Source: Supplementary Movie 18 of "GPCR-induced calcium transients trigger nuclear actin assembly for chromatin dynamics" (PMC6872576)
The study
The authors treat living NIH3T3 mouse fibroblasts with receptor ligands or calcium-raising drugs, film actin in the nucleus by confocal microscopy, and test whether the formin INF2, an actin regulator, has a role.

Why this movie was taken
It is the control of a knockdown and rescue set. Cells stably express nAC-GFP (gray), an actin-binding nanobody carrying a nuclear localization sequence. They were transfected with AC-mCherry-NES (red), the actin probe with a nuclear export signal, which reports cytoplasmic actin; with BFP alone; and with non-targeting control siRNA labelled with AlexaFluor 647. The BFP (green) and siRNA (magenta) channels are not apparent in the frames seen. Left panel: gray only; right panel: gray plus red. The stimulus is 0.2 U/mL thrombin; in sister movies the stimulus is added at time zero. The clock runs 00:00 to 02:25 (read as min:s), 30 frames about 5 s apart. The scale bar length is not stated for this movie (20 µm in sister movies).

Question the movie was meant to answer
In control siRNA cells given thrombin, does the distribution of the nuclear actin probe change, and if so when and in which cells?

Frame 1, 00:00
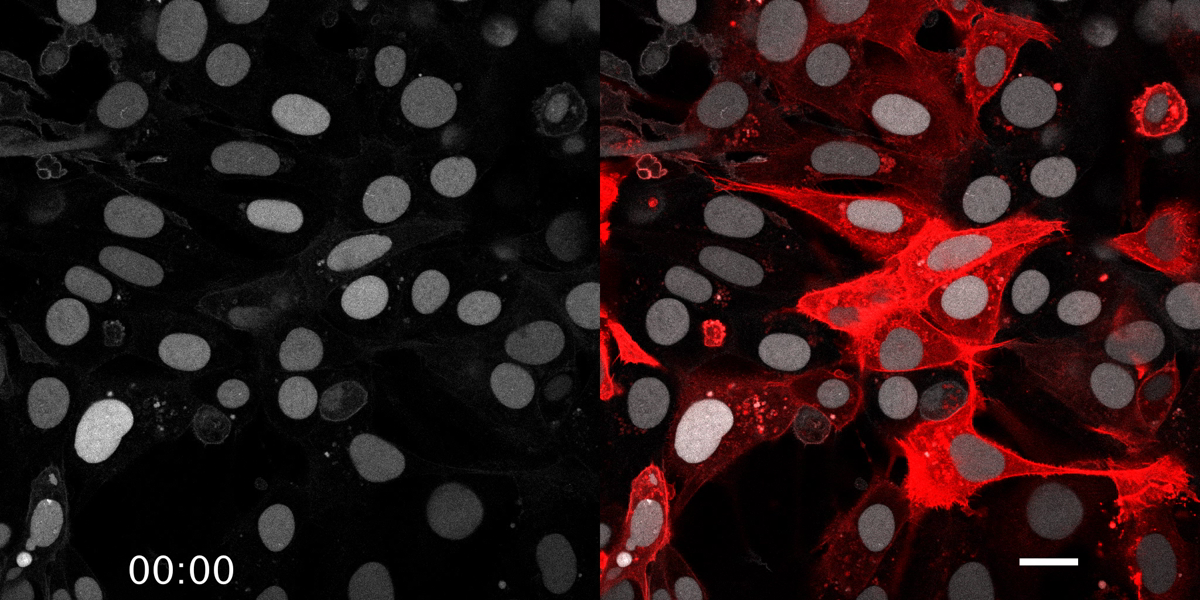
These NIH3T3 fibroblasts keep actin in two pools, on either side of the nuclear envelope. Profilin and other carriers shuttle monomers through nuclear pores, while cytoplasmic actin builds the cortex, bundles and protrusions. Thrombin cleaves PAR1, and in fibroblasts this is known to engage Gq, phospholipase C and IP3, releasing calcium from the ER within seconds, as well as G12/13–Rho signalling. Calcium could reach the nucleus and activate a formin such as INF2, which nucleates and elongates filaments. Because the siRNA is non-targeting, INF2 should still be present, so these cells set the normal response against which knockdown is judged.

At time zero the nuclear actin pool looks mostly unassembled: nAC-GFP fills almost every nucleus evenly, with no filament network or bright rim. There are exceptions: one dim nucleus already holds a clear, short curved streak, and the nucleus beside the central cluster has a fainter one at its edge, so a little actin, or probe aggregate, is condensed from the outset. The nanobody binds both monomers and filaments, so an even signal cannot exclude short or sparse filaments, and brightness differences between nuclei probably reflect expression. AC-mCherry-NES, strong in only some cells, stays largely outside the nuclei and shows actin already assembled in the cortex, spiky edges and a long, thin cell extension.

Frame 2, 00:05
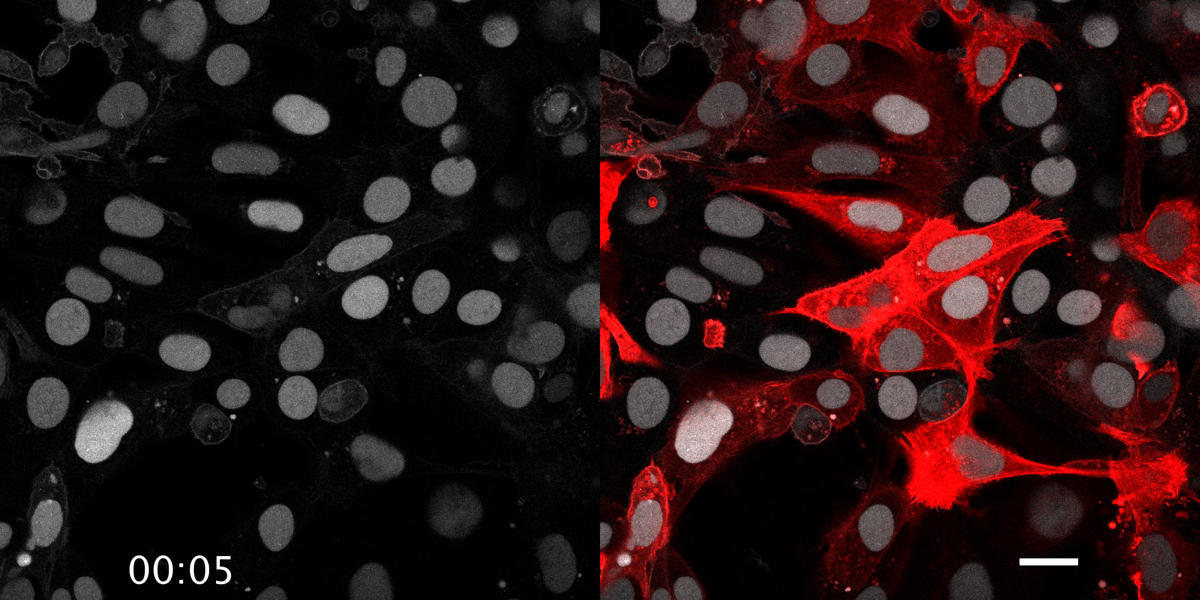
The nuclear actin pool has not visibly reorganised after the first 5 s. nAC-GFP remains even in most nuclei, with no filament network or bright rim. The curved streak in the dim nucleus persists, though only part of it is now in view, and the fainter edge streak beside the central cluster is out of sight. Thrombin must still mix through the medium, cut PAR1 and raise calcium before any formin could respond, so a lag is expected, and it probably explains the silence.

Cytoplasmic actin looks different, with more fibres in the spiky lamella at the end of the long extension, AC-mCherry-NES speckles over that cell's nucleus, and a sharp dimming along several cell margins. Because blurred nuclei also appear or brighten across the field and some nuclear edges soften together, the optical section has moved to another height in the cells. I would not read these changes, or the loss of the edge streak, as assembly or disassembly, nor the speckles as probe entering the nucleus.

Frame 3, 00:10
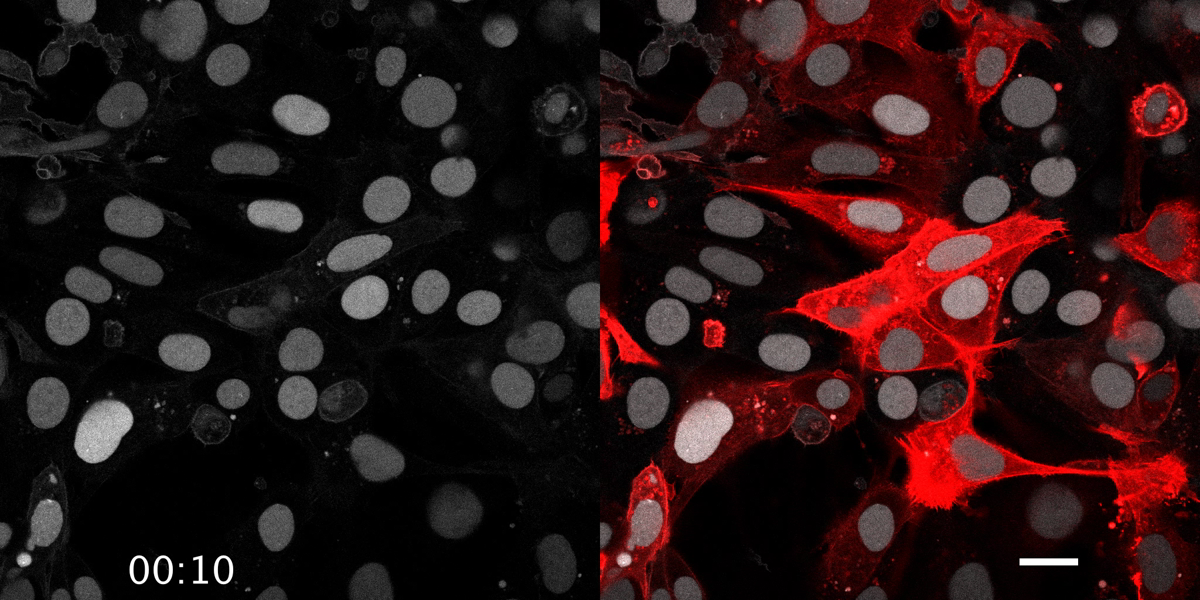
The nuclear actin pool still shows no reorganisation 10 s into the recording. nAC-GFP stays smooth in nearly all well-focused nuclei, including the bright pair in the central cluster, with no signal gathering at the envelope and no loss from the interior; the one clear filament-like structure is the curved streak that was there at the start. If thrombin was added at time zero, PAR1 signalling and calcium release may only now be starting; without a calcium reporter, I can't tell a delayed signal from one that has arrived but not yet driven detectable assembly.

Cytoplasmic actin also keeps its architecture: the long extension and its spiky ends persist, so no Rho-driven retraction is visible yet. The AC-mCherry-NES-rich patch capping one nucleus beside the cluster looks smaller and weaker, which could be a ruffle or bleb subsiding. However, the blurred nuclei that came into view 5 s ago dim as well, so the section is probably drifting back towards its starting height, and I would not count this as a thrombin response.

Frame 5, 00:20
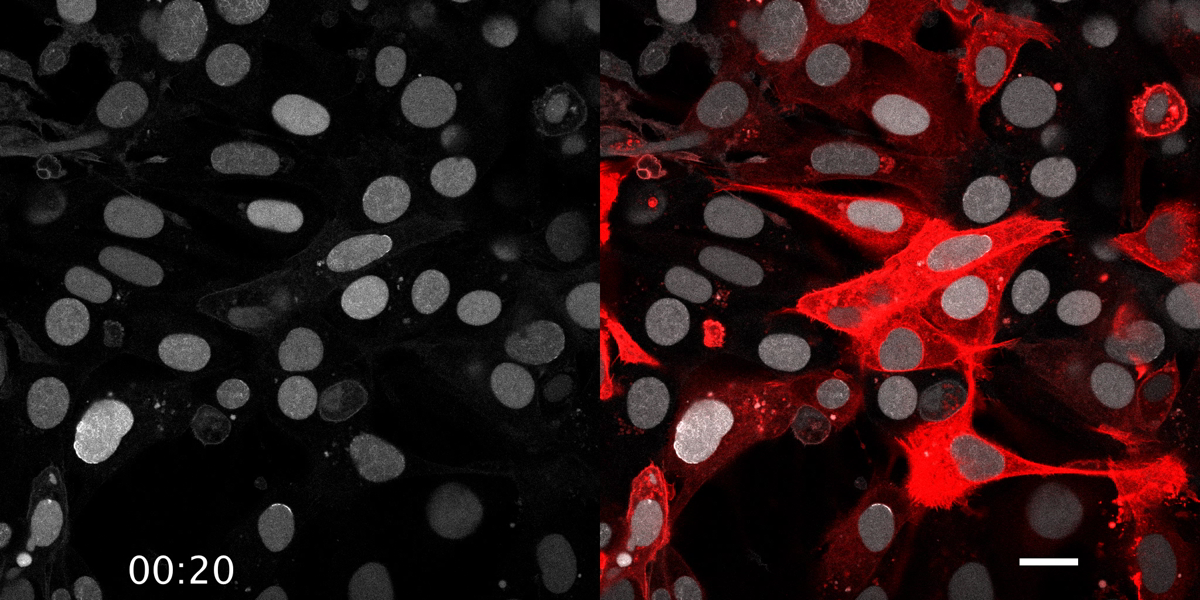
The nuclear actin pool has now begun to reorganise, and the lag is short. By 00:15 nAC-GFP gathers at parts of the envelope in a few nuclei: the elongated one in the central cluster, the very brightest nucleus and an isolated egg-shaped one. By 00:20 these partial rims and caps are stronger, the egg-shaped nucleus's cap is about twice as bright as its interior, and many other nuclei have turned from smooth to grainy. That interior dims by about 10% as the cap grows, so the probe is probably being drawn out of its diffuse pool onto new filaments. Calcium has probably reached these nuclei and activated a formin at the envelope, INF2 being the candidate: it also resides at the inner nuclear membrane, and its loss reduces thrombin-induced nuclear actin in these cells (PMC11549082). Some nuclei still look even.

Cytoplasmic actin reorganises at the same time. AC-mCherry-NES brightens around the nuclei of several expressing cells, and dims at the border between cluster cells. This resembles the calcium-driven actin reset of other cells, in which INF2 builds filaments on the ER and nuclear surface while the cortex loses actin (PMC5140269). Cell margins elsewhere are also dimmer than at the start, but the earlier focus change may contribute there.

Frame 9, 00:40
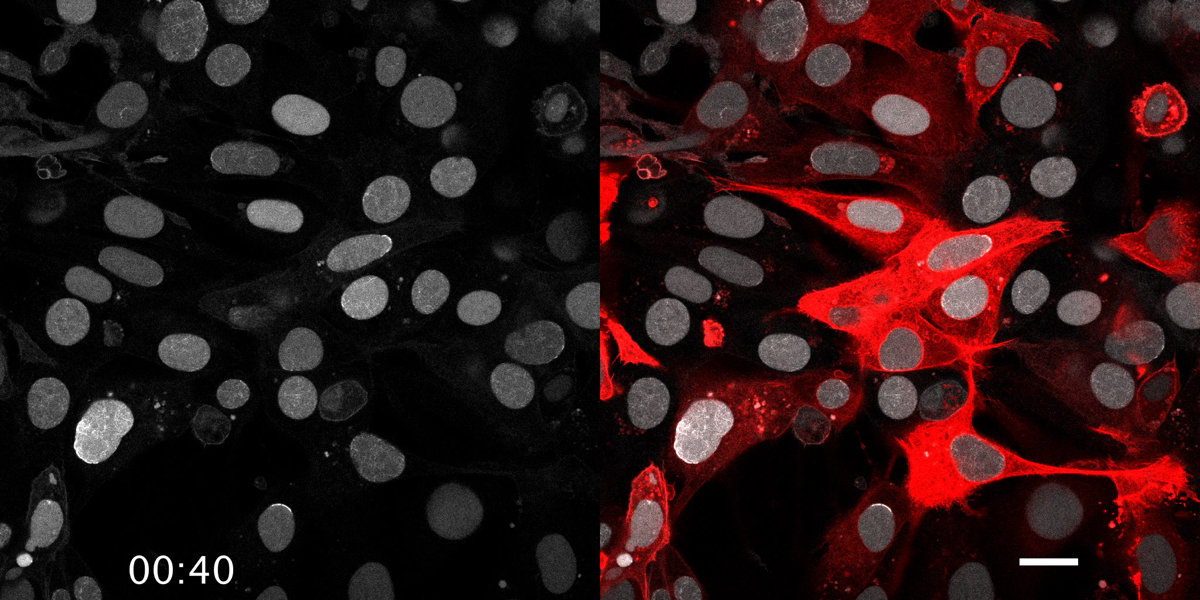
The nuclear response is still building and spreading, and approaches its maximum in most responding nuclei over these 20 s. The caps strengthen where they first formed: from about 1.2 to 1.5 times the interior on the elongated cluster nucleus, and from 2.0 to 2.7 on the egg-shaped one. New partial rims sharpen on other nuclei, including a large one and a dim oval one among the cells away from the cluster. In the round cluster nucleus, specks and short streaks appear and nAC-GFP concentrates along part of its edge. The nucleus beside the cluster shows curved strands inside, so some actin probably forms short filaments or bundles in the interior as well as at the envelope. Assembly is therefore outrunning disassembly.

Several nuclei, including a large round one, remain nearly smooth.

AC-mCherry-NES also keeps accumulating around the nuclei of several cells and through the body of the spiky cell, while the border between cluster cells is dimmer than at 00:00. Two bright nuclei stay smooth although actin rims build on their cytoplasmic side. In those cells the signal evidently reached the cytoplasmic actin machinery, so a failure of thrombin sensing is unlikely to explain their quiet nuclei; a local nuclear limit is my guess.

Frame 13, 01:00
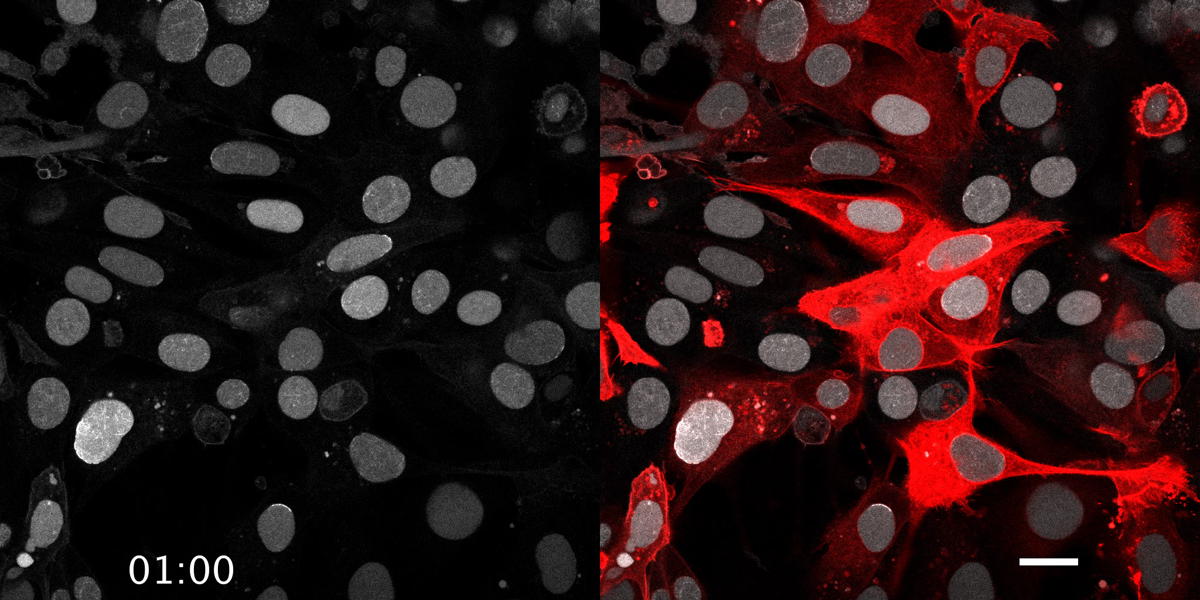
The nuclear actin response is passing its peak in the nuclei that answered first: disassembly is gaining on assembly. The elongated cluster nucleus keeps its nAC-GFP cap at the same end, 45 s after it first appeared, so the filaments apparently stay at a fixed part of the envelope. The cap on the egg-shaped nucleus falls from about 2.7 to 2.1 times the interior, and the edges of the brightest nucleus and the round cluster nucleus soften slightly. A few later rims, such as that on the dim oval nucleus, still hold, so cells are out of step by some seconds. As calcium falls, formin activity would drop and cofilin-type severing could return actin to the diffuse pool.

The large round smooth nucleus still shows no assembly, so it is not simply a late responder within this first minute.

In the cytoplasm, the AC-mCherry-NES rims around several nuclei remain near their maximum, while actin at cell margins starts to recover, the first sign that the cytoplasmic shift will reverse. An AC-mCherry-NES patch over the edge of the elongated nucleus, building since the cap began to form, is now clear, and nAC-GFP is slightly dimmer there. It is probably cytoplasm above, below or in a fold of the nucleus rather than probe entry.

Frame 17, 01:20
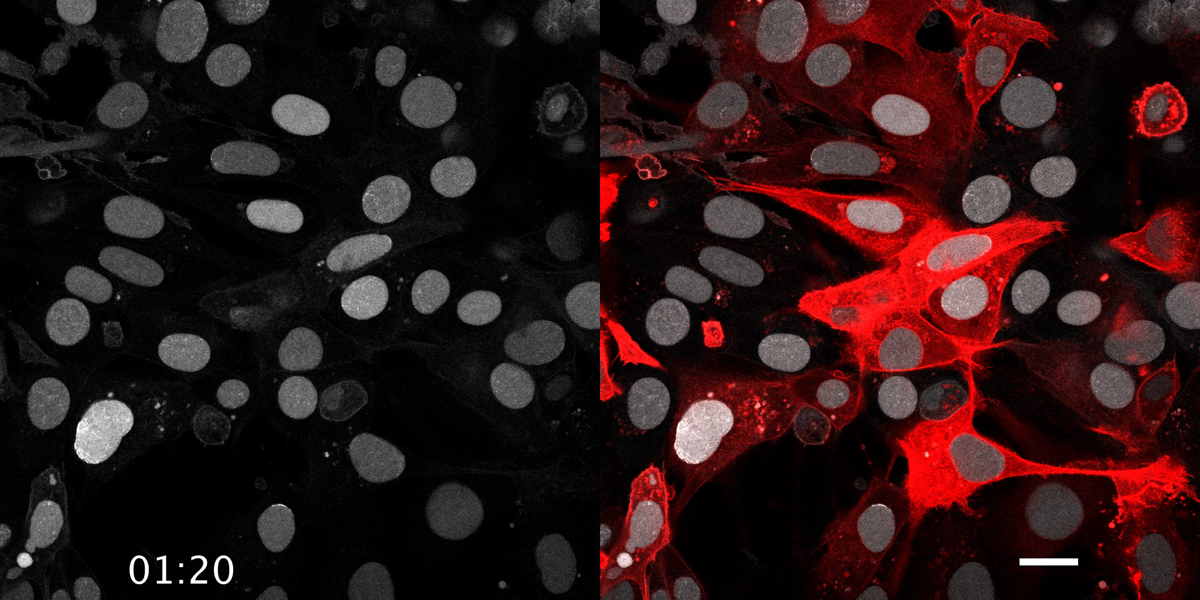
The nuclear actin response is now clearly reversing: the filaments are probably being disassembled, returning nAC-GFP to the diffuse pool. The pace differs between nuclei. The elongated cluster nucleus loses most of its cap, from about 1.35 times the interior to near parity, whereas the egg-shaped nucleus keeps a distinct cap at about 1.8. The nucleus beside the cluster begins to lose its interior strands but still shows many, the round cluster nucleus keeps weak specks and edge signal, and several grainy nuclei are smoother. Nuclear outlines stay sharp and interiors brighten slightly, so defocus or bleaching explains this poorly, and return of probe to the nucleoplasm fits.

Falling calcium probably lets formin activity drop while cofilin-type severing continues, although neither is measured here.

The cytoplasmic shift reverses on the same schedule. The AC-mCherry-NES rims fade around several nuclei, including those that never assembled nuclear actin, and fibres and signal return at cell margins. Perinuclear and nuclear filaments thus seem to share a timer, even where only one of them formed. The patch over the elongated nucleus becomes somewhat clearer instead of fading, so it does not behave like the transient perinuclear actin.

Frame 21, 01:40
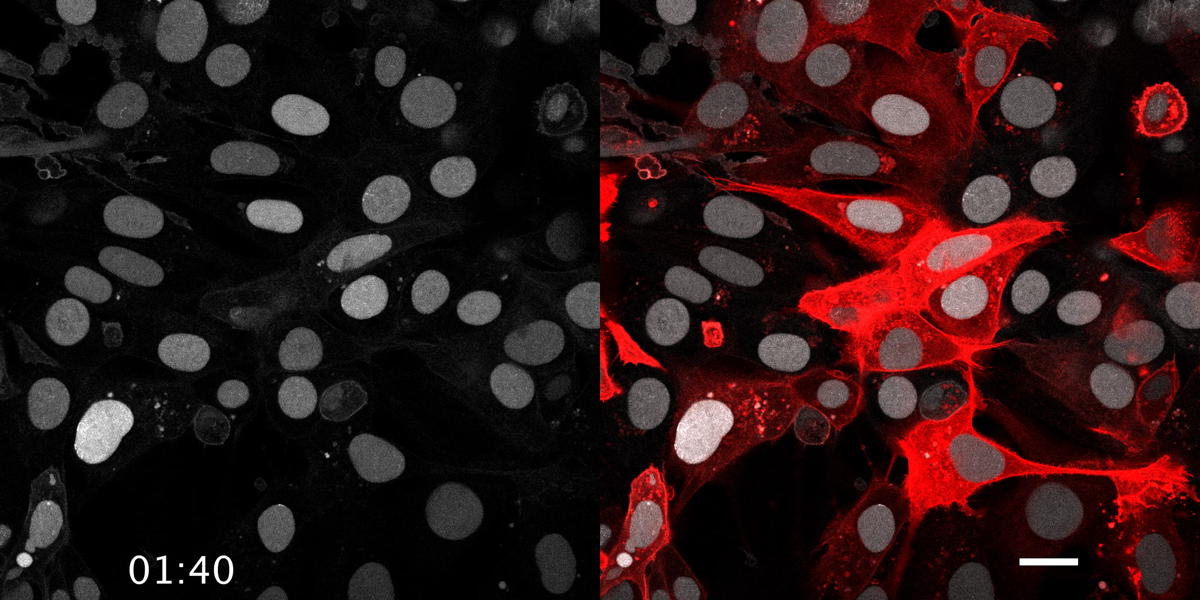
The nuclear actin system is settling back toward its unassembled state, and disassembly keeps up its pace. Between 01:20 and 01:40 the cap on the egg-shaped nucleus drops from about 1.8 to 1.1 times the interior, the elongated cluster nucleus loses the last of its cap, and the nucleus beside the cluster loses many of its interior strands. The probe stays nuclear throughout, so it is redistributing within the nucleus, not being exported.

Some structure outlasts the rest: the round cluster nucleus keeps specks and a weak edge, and a nucleus at the margin of the field keeps a fine mesh. These may be bundled filaments that cofilin severs slowly, as fascin bundles do in vitro (PMC10949937), or sites where a little formin activity persists. The edge streak beside the cluster was present before the response, so it is weak evidence for a lasting product of it.

The AC-mCherry-NES rims have now almost gone, and margins and fibres have regained about their starting brightness, so the cytoplasmic shift is nearly complete in both directions. The lower fringe of fine spikes on the spiky cell body has smoothed into lobes, although the long extension holds and there is no gross contraction. The patch over the elongated nucleus sharpens into a wedge where nAC-GFP is dimmer, probably cytoplasm indenting or overlying the nucleus.

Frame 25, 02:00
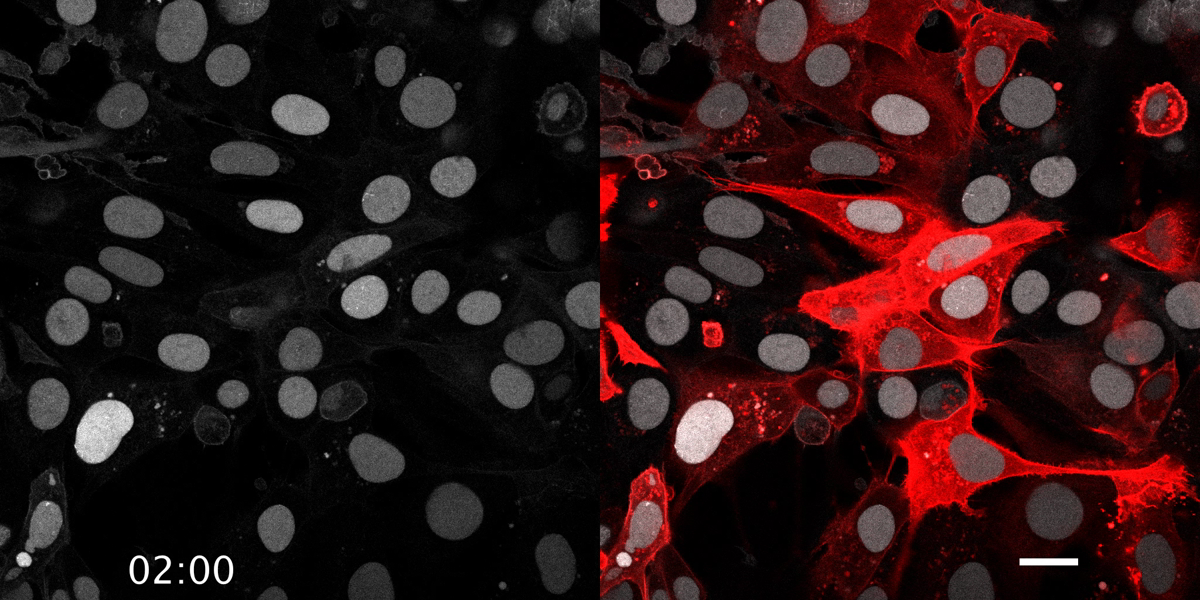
The nuclear actin pool has almost returned to its unassembled state, and the last filaments are going. The isolated egg-shaped nucleus loses its nAC-GFP cap over these 20 s, and the edge specks on the brightest nucleus become fainter. The nucleus at the margin of the field, which made one of the densest meshes, is the slowest: its mesh fades but is still visible. The round cluster nucleus holds a few specks, and the nucleus beside the cluster is almost smooth apart from the edge streak it already had at the start. No nucleus visibly starts a second round of assembly, which fits a single calcium pulse and formin activity that has shut off, though neither is measured here.

The cytoplasm has completed its own cycle. AC-mCherry-NES around the nuclei is close to its starting level, and margins and fibres are as bright as at 00:00 or brighter, so actin has apparently been handed back from the perinuclear region to the cell edge. The long extension remains, without obvious contraction.

The wedge over the elongated cluster nucleus persists, and nAC-GFP there has fallen to about 0.7 of the rest of the nucleus. That favours cytoplasm pushing into a fold of the envelope over export-tagged probe mixing into the nucleoplasm.

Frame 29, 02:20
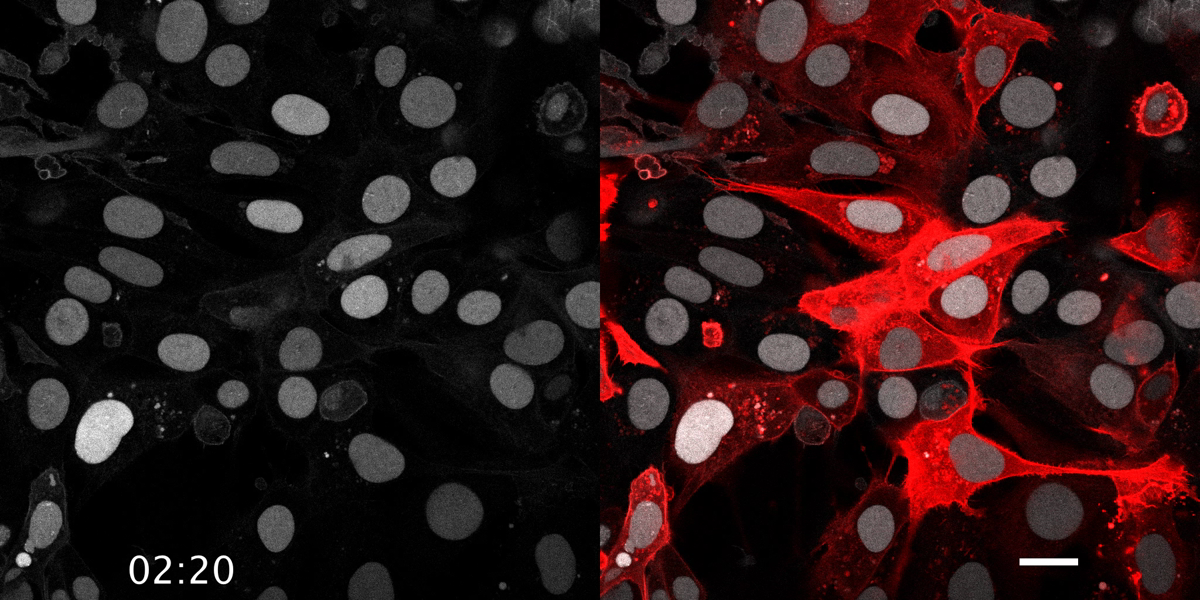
The nuclear actin pool has now all but completed its return to the diffuse state, as the slowest filaments also come apart. In the round cluster nucleus the remaining nAC-GFP specks fade until it is nearly smooth at 02:20, and the mesh in the nucleus at the margin of the field thins further without quite vanishing. Most of the residue was therefore probably just slower to disassemble, perhaps because it was denser or bundled. Two structures do not go: the curved streak in the dim nucleus and the short edge streak in the nucleus beside the cluster. Both were there at 00:00, and the curved one is about as bright now as then. They are best read as pre-existing condensed actin or probe aggregates, not as leftovers of the thrombin response.

No new rims form, so continued thrombin exposure does not visibly trigger a second round. Receptor desensitisation or calcium clearance could explain this, but neither is measured.

AC-mCherry-NES shows no second perinuclear rim either, and the recovered cell margins hold. Nuclear and cytoplasmic actin have thus each gone through one transient, rising within about 20 s and largely reversed by about 02:00. The wedge in the elongated nucleus, with dimmer nAC-GFP, is the main change that has not reversed.

